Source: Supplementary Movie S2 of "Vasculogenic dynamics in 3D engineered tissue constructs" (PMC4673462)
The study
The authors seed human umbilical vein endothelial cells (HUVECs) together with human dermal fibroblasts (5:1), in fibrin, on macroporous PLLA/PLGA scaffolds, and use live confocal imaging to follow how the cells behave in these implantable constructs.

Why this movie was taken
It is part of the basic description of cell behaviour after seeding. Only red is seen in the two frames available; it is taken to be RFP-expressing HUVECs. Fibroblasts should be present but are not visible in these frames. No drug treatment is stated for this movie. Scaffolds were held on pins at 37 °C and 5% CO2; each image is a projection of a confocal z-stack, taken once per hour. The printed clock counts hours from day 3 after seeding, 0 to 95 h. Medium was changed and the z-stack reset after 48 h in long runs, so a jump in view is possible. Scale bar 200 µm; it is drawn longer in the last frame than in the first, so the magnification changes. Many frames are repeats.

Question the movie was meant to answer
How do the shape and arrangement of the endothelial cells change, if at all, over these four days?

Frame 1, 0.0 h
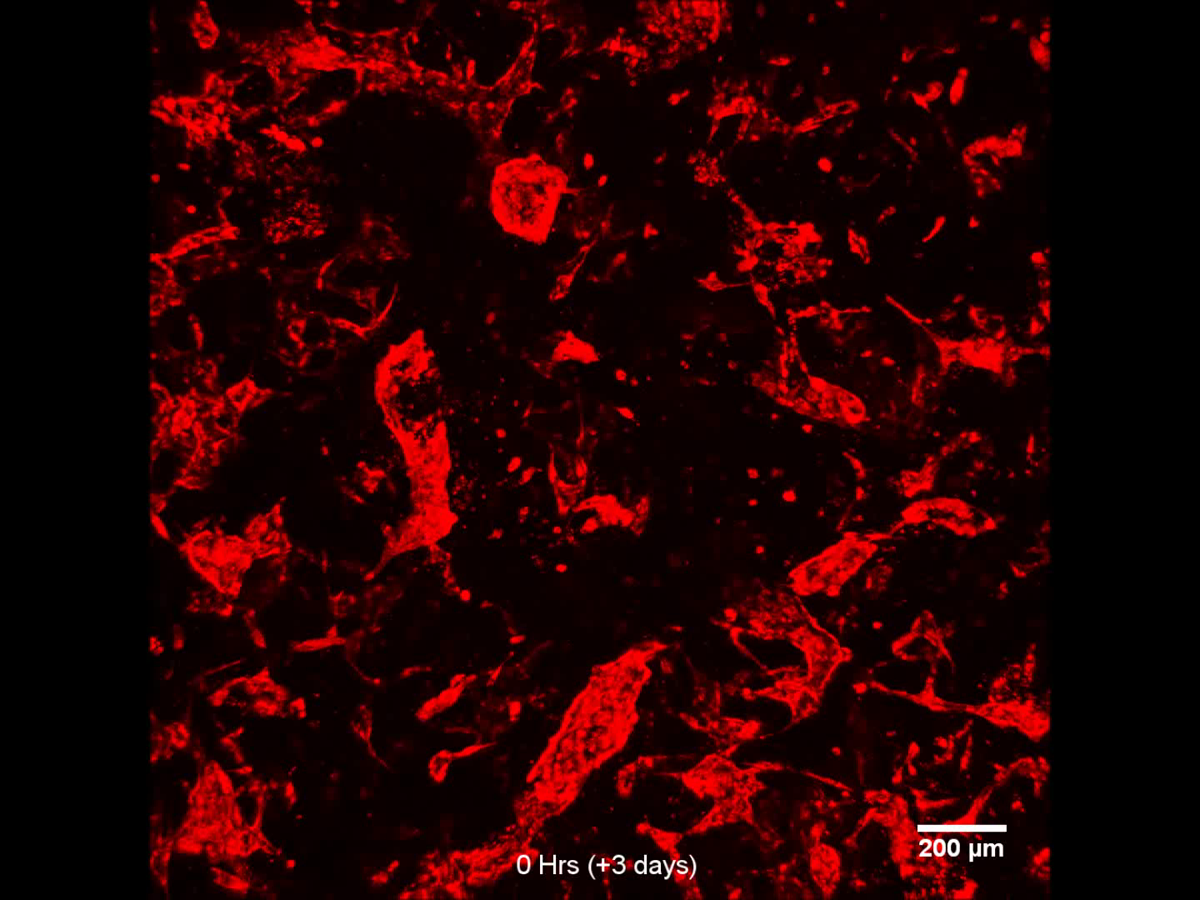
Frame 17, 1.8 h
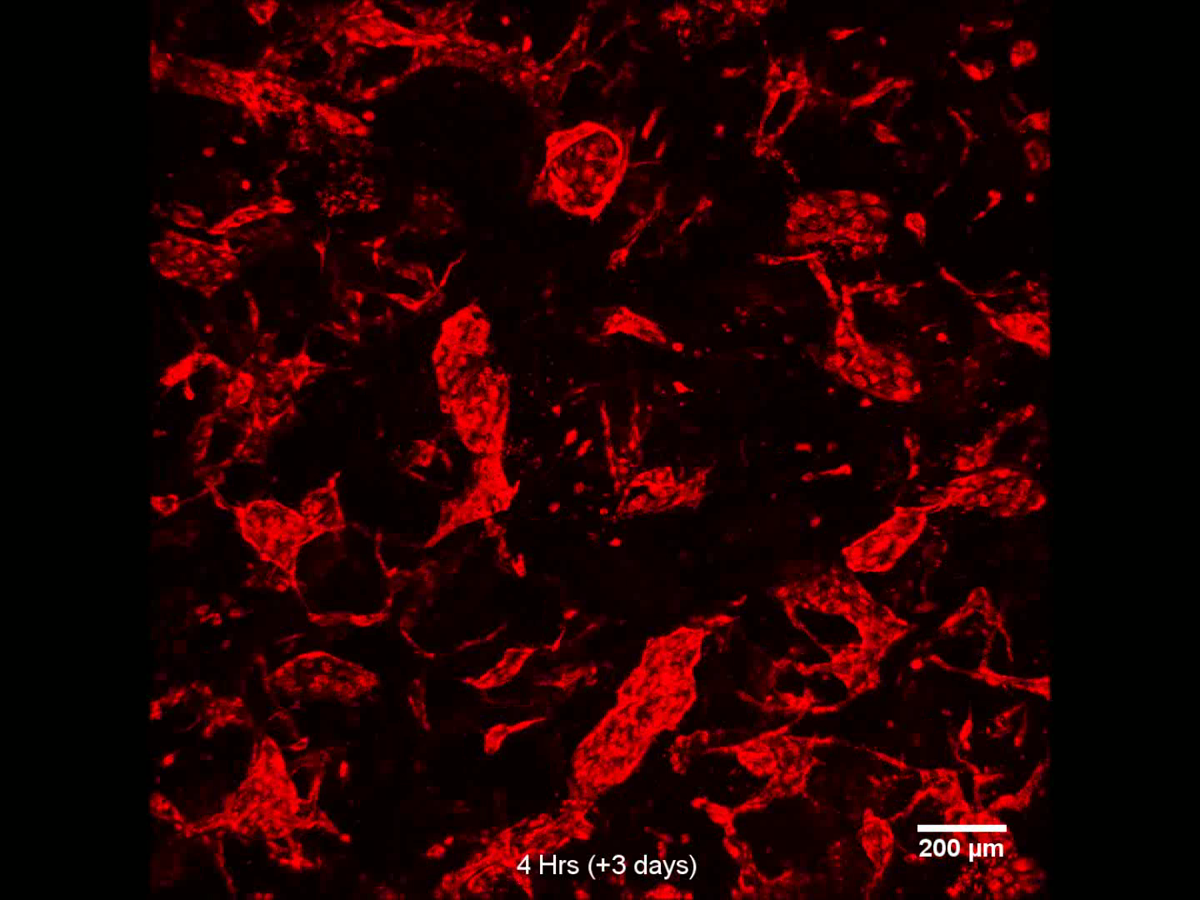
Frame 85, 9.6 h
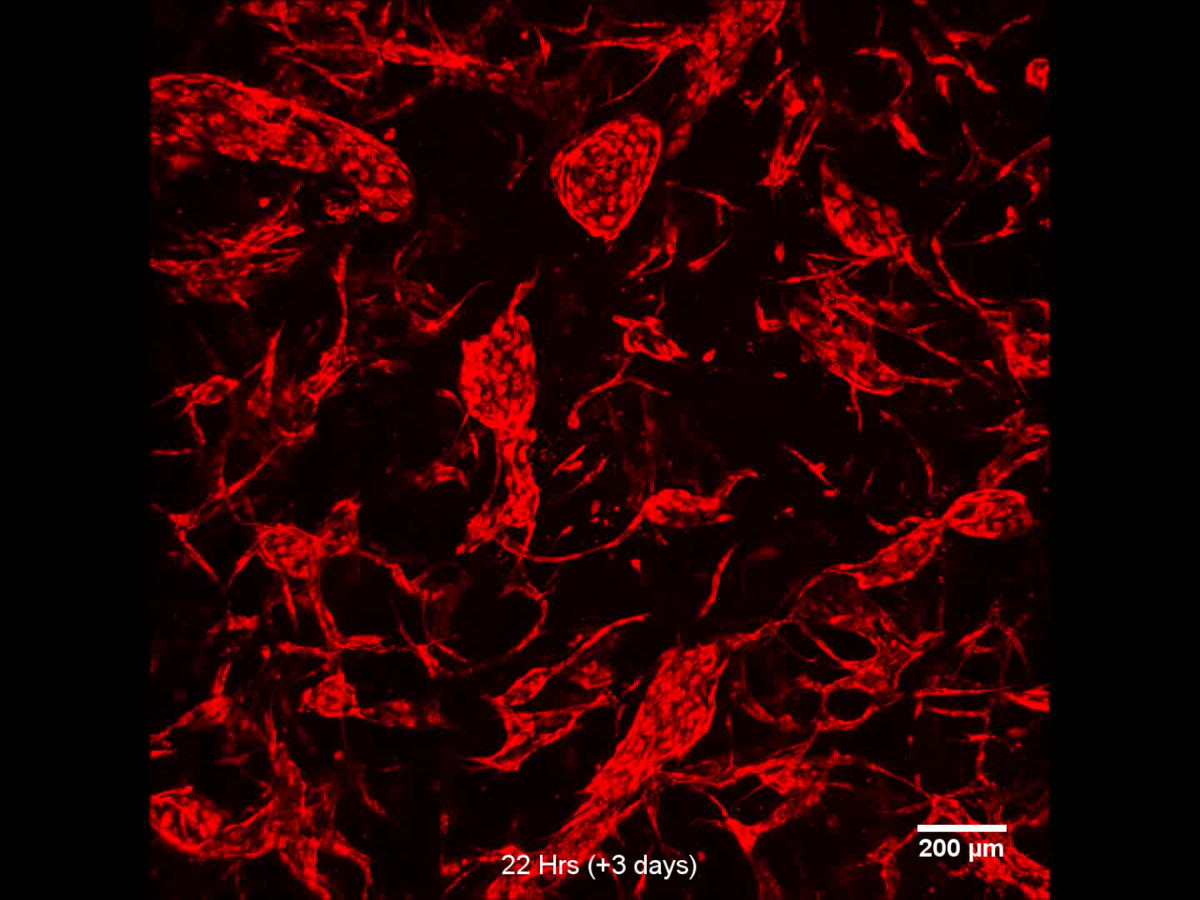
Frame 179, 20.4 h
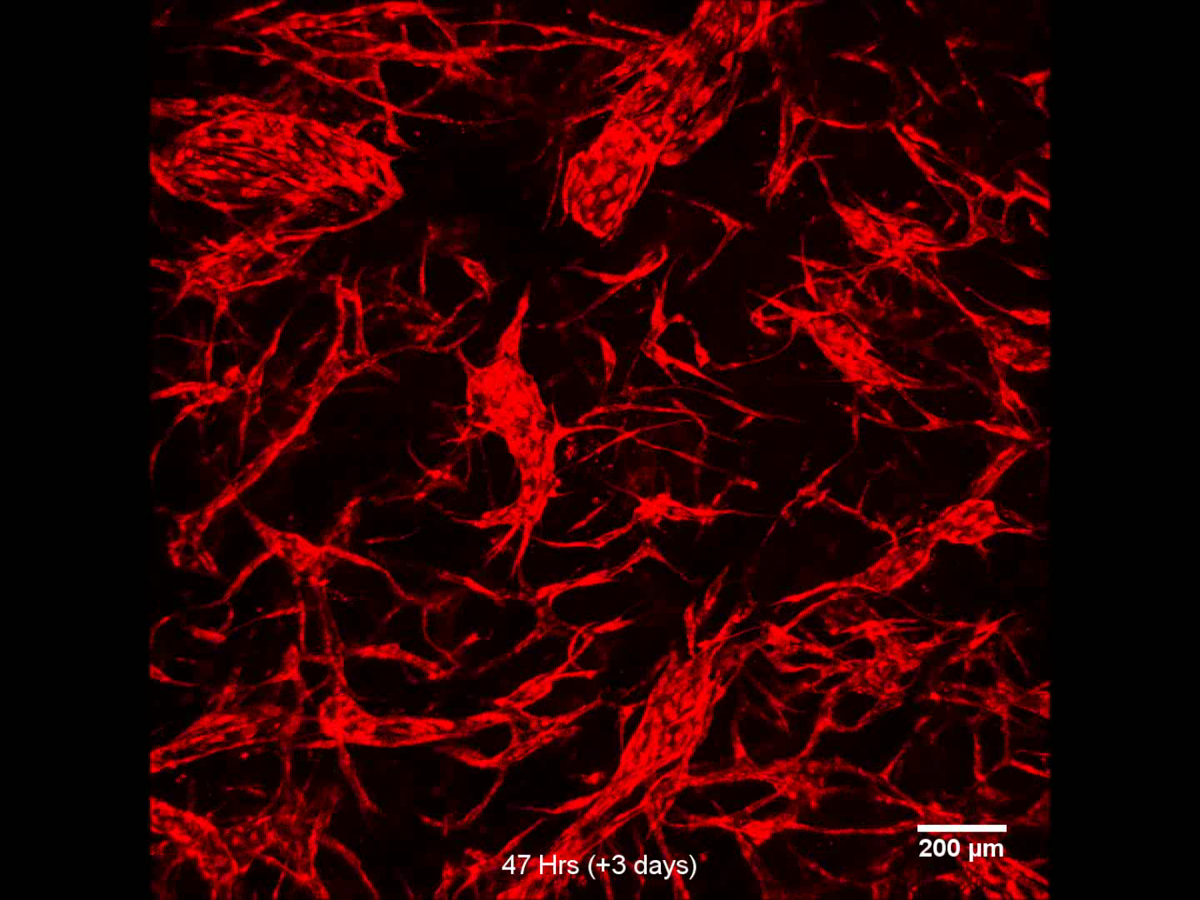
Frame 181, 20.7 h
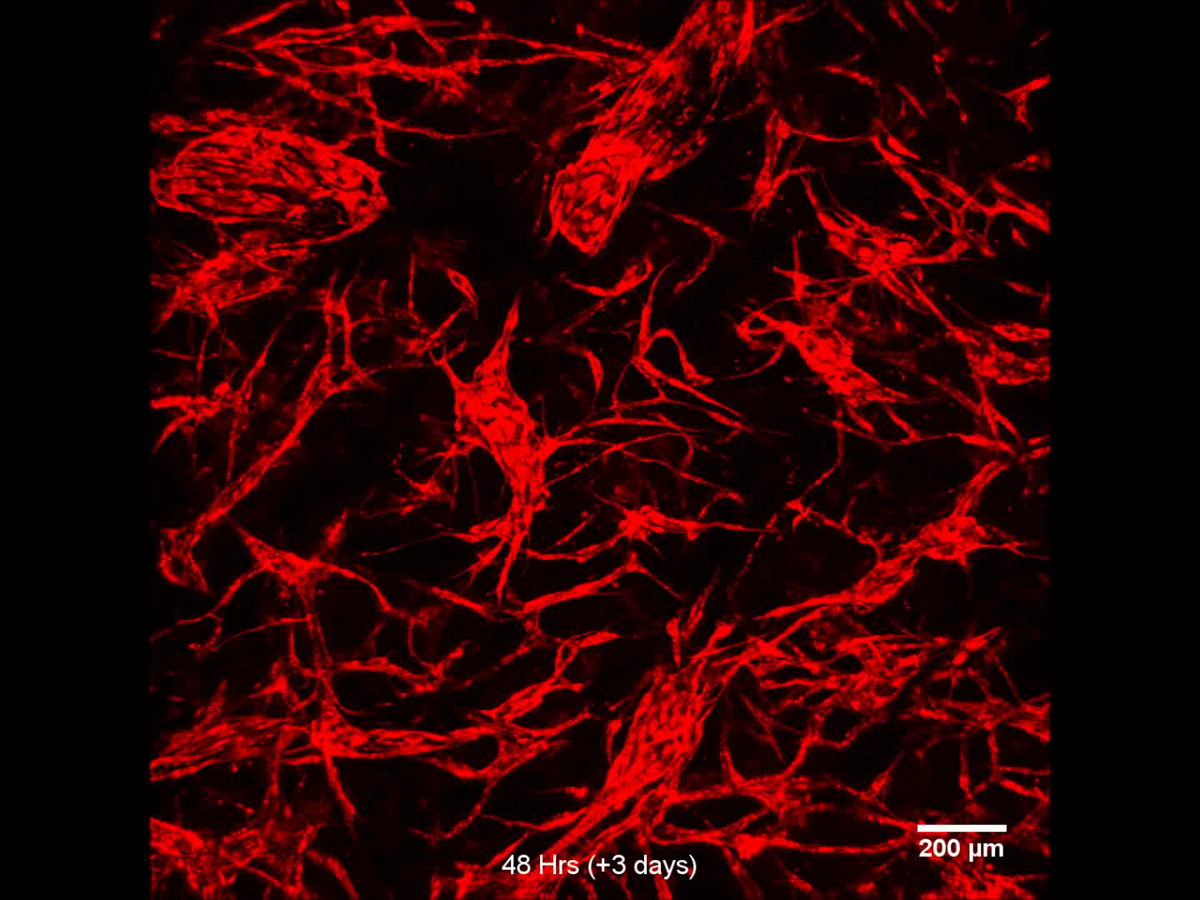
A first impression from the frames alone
A sheet appears to become a network by thinning and perforating, not by sprouting. Seen: from 0 to about 22 h a cobbled film spans between brighter curved edges around an opening. The film dims between those edges, and by about 43-48 h the same place holds crossing strands and several openings. Inference: tension could draw cells from the middle of the sheet into its margins so that holes open and the rims become cords. This differs from tip-cell sprouting, which the notes stress elsewhere, and two routes could operate side by side in one construct. A film moving out of the imaged depth would look similar.

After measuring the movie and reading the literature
Vessel loops closed by strands, not sheet holes
A patch of human vessel-lining cells that seemed to tear open into a network does fade for about a day, but its main opening was there from the start and shrank, and the other loops we could follow were closed by strands growing in, with retreat of the patch adding part of the empty space.

The question was whether a flat patch of endothelial cells becomes a network by thinning and tearing open, a route distinct from sprouting. The decisive tests, full-depth stacks and tracked nuclei, cannot be run on this projected movie, so the origin of rim cells and the cause of fading stay untested.

The patch is real. A cobbled arch surrounds an oval opening at the start, and crossing strands with several openings fill the place by 43-48 h. It also truly fades: the upper film drops from 91 to about 47 grey levels by 28-30 h. Over the first 18 h nearby bodies lose only about 13% and the frame mean holds.

The openings do not behave as tears. The main one is there at frame 1 and shrinks, by 26 pixels per hour (17 to 38) from 3 to 18 h, at every threshold tried; later it cannot be measured. I followed three events that closed or split loops: a lower bay closed at 2-4 h, an upper loop closed at 16-18 h, the lower opening split near 21 h. A strand did it in 3 of 3, and a hole born in intact film in 0 of 3. The upper rim that makes the faded film look perforated is an arrival: a tip from the left and an arc from the diagonal body meet beyond the film's earlier margin. Their speeds, about 5.5 and 10 um/h, lie inside the paper's tip-cell histogram, though below its mean of 17.

Some results go the other way. The lower opening grows by 49 pixels per hour, and 31-50% of the dark space under the new arc had been film. Loss and gain of signal in the upper box balance, although the gain lies mostly on the incoming arc. Film retreat thus supplies part of the emptiness. But signal also returns diffusely by 39 h, which could be depth movement or re-spreading; the 48 h reset does not decide.

I commit to strand arrival as the main route at this one arch, about 75%; a mixed route 15%; perforation 7%.

The source paper already reports both ingredients, anastomosis and cluster thinning, films them in S5 and S6, and prints this field in Figures 1C, 3A and S2. None of five other movies opened shows perforation, three only sampled. In zebrafish, vascular meshes likewise form mainly by sprouting. The finding is ordinary.

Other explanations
1. Perforation of an intact sheet, with cells drawn into rims: about 7%. For: film dims, lower opening grows +49 px/h, loss and gain balance in the upper box. Against: 0 of 3 events begin as a hole in film, main opening shrinks, upper rim arrives from outside, mean rim of the main opening does not brighten.
2. Mixed route, film retreat doing as much as strands, so rims contain cells of both origins: about 15%. For: 31-50% of the dark area under the arc and 31% of the lower opening were film earlier, film margin draws back from about 125 to 60 um from the opening centre. Against: loss may be depth; no cell identity.
3. Depth or projection change as the whole story: about 3%. For: diffuse recovery by 39 h. Against: edges change shape and strands arrive. The 48 h reset does not decide it: film 77 to 89 lies in the frame-wide block range 0.90-1.16. As a contributor to the fading it is quite possible.
4. Bleaching or display scaling: under 1%; references and frame mean do not follow the film.

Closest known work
PMC4673462 (opened; source and nearest): same field; sprout anastomosis and cluster thinning already reported. What is left: a thin film, rather than a compact cluster, retreating while strands enclose it, at one site; a detail, not a new route.
PMC10706262 (opened, passages): zebrafish caudal vein plexus; meshes form mainly by sprouting, then grow and merge. Same lesson that sprouts can enclose openings; differs as in vivo and lumenised.
PMC6327038 (opened, passages): monolayer or network according to matrix mechanics, network needs actomyosin contractility. Bears on the tension idea; not holes opening in a ready sheet in the passages read.
PMC2939056 (opened, passages): quail vasculogenesis; avascular areas vanish and re-form elsewhere. Similar theme in an embryo.
PMC6026200 and PMC8669669 (search listing only, not opened): intussusceptive and coalescent remodelling in vivo.

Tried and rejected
Flood-fill hole area jumped when the thin left cord dropped below threshold; replaced by a watershed basin, repeated at five thresholds. The same measure that finds shrinkage of the main opening finds growth of the lower one, so it can see growth. It fails for the main opening from 19 h. Rim and total-signal comparisons are limited because the authors' projections were contrast-enhanced. The upper-box loss/gain balance includes the new arc and shifts of the neighbouring body, so it cannot count cells. The 48 h reset was rejected as a focus test. Elsewhere in the movie: the late ring beside the central body is enclosed by strands joining; the small upper-left cluster becomes C-shaped as its dim interior opens to one side, a possible thinning case in a cluster that counts against a strand-only view. The end gap in S5 lies between the shrunken cluster and a later strand. Repeated frames were collapsed to one per hour.

